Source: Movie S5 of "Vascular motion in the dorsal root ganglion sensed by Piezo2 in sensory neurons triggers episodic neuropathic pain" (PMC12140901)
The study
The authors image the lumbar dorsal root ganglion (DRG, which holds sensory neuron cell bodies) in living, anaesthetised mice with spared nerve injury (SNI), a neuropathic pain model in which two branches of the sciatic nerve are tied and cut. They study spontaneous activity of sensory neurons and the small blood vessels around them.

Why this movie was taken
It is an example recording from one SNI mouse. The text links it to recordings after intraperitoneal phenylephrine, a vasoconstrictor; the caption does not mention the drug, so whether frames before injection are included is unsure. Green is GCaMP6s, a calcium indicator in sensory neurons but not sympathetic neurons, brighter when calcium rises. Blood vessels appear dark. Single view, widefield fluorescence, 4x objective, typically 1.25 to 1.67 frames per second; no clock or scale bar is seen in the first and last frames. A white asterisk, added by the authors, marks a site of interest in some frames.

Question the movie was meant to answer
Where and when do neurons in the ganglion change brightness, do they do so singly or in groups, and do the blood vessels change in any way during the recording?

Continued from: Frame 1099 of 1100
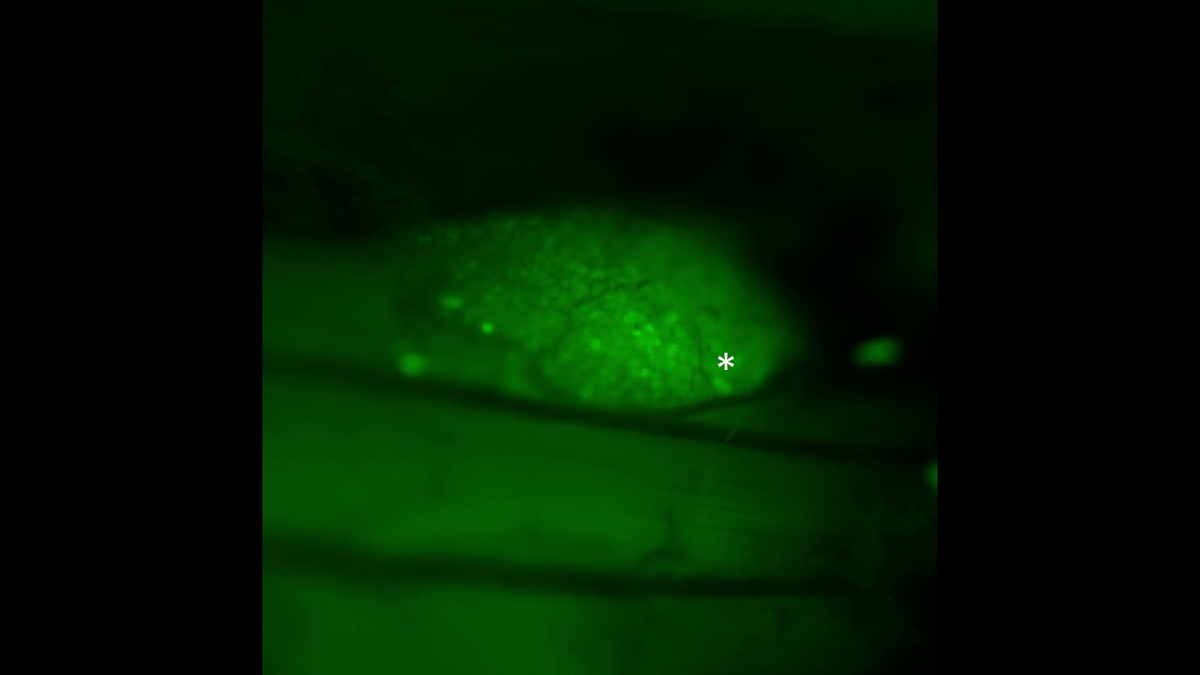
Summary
Sensory neuron somata in the injured ganglion sit among satellite glia and fine vessels. GCaMP6s reports their calcium, which probably rises with repetitive firing and is cleared over seconds. Early on (frames 1–97), a few tapered-end neurons are active one after another, some repeatedly. A cluster follows beside the marginal vessel (148–200) and a larger one at the blunt end (251–290). About ten neighbours fire at the tapered end (503–521), and activity then shifts to the branching vessels (535–566). The largest burst starts there at 655, exceeds twenty somata by 673 and gives way to tapered-end firing through about 748. Other foci are active at 775–811.

A thin, probably superficial vessel by the asterisk jumps inward over the blunt-end neurons at 213–215, straightens at 495–497, bows at 547–551, then empties or withdraws at 841–857 and does not return. Flanking neurons fire from 251, from 873 and, more weakly, from about 997. At typical acquisition rates, and if no frames were skipped, the movie spans about 11–15 minutes. Most neurons stay quiet at any moment.

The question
Partly answered. Neurons change brightness both singly (1–97) and in neighbouring groups (148–200, 251, 503, 535, 655–706, 873, 997), at shifting sites, with recruitment over seconds to tens of seconds. Vessels do change: the thin vessel moves abruptly while the somata beneath it shift little, and later disappears. Bursts in the neurons it crosses begin about 22–29 seconds after the jump at 215 and about 10–13 seconds after its loss at 857. Its movements at 495 and 547 are not followed by a burst in the same flanking group, and the burst at 997 has no visible vessel event, so causation is unproven. Its fading at 350–425 is explained by focus, since the deeper forked vessel fades with it. The deeper, branching, marginal and larger vessels show no convincing calibre change. No drug effect can be judged.

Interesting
1. Recruitment accelerates from a few neurons to over twenty (661–673), then reaches the tapered end (684–706), leaving silent cells between active ones. This could mean a slow local signal acting on neurons with different thresholds. The order is fairly certain, the mechanism is not. In other work, a purinergic agonist applied to the ganglion activates satellite glia and neurons in vivo (PMC9330736). Test: faster imaging with potassium or ATP sensors, while blocking gap junctions or purinergic receptors.

2. At least five of the same blunt-end neurons fire in all three bursts there (251, 873, 997), but a different cell leads the second from the first. A site-wide trigger fits better than one pacemaker neuron. Confidence is high for the repeats, moderate for this reading. Test: silence the leading cells one at a time, and separately displace or close the vessel.

3. The thin vessel's jump and its loss each precede firing of the neurons beneath it. Traction on mechanosensitive neurons (Piezo2 is expressed in many, PMC7313462) or altered perfusion could link them. Confidence in the vessel changes is high, in the link low with two pairings. Test: plasma label and volumetric imaging with tissue-strain tracking, then block mechanosensitive channels.

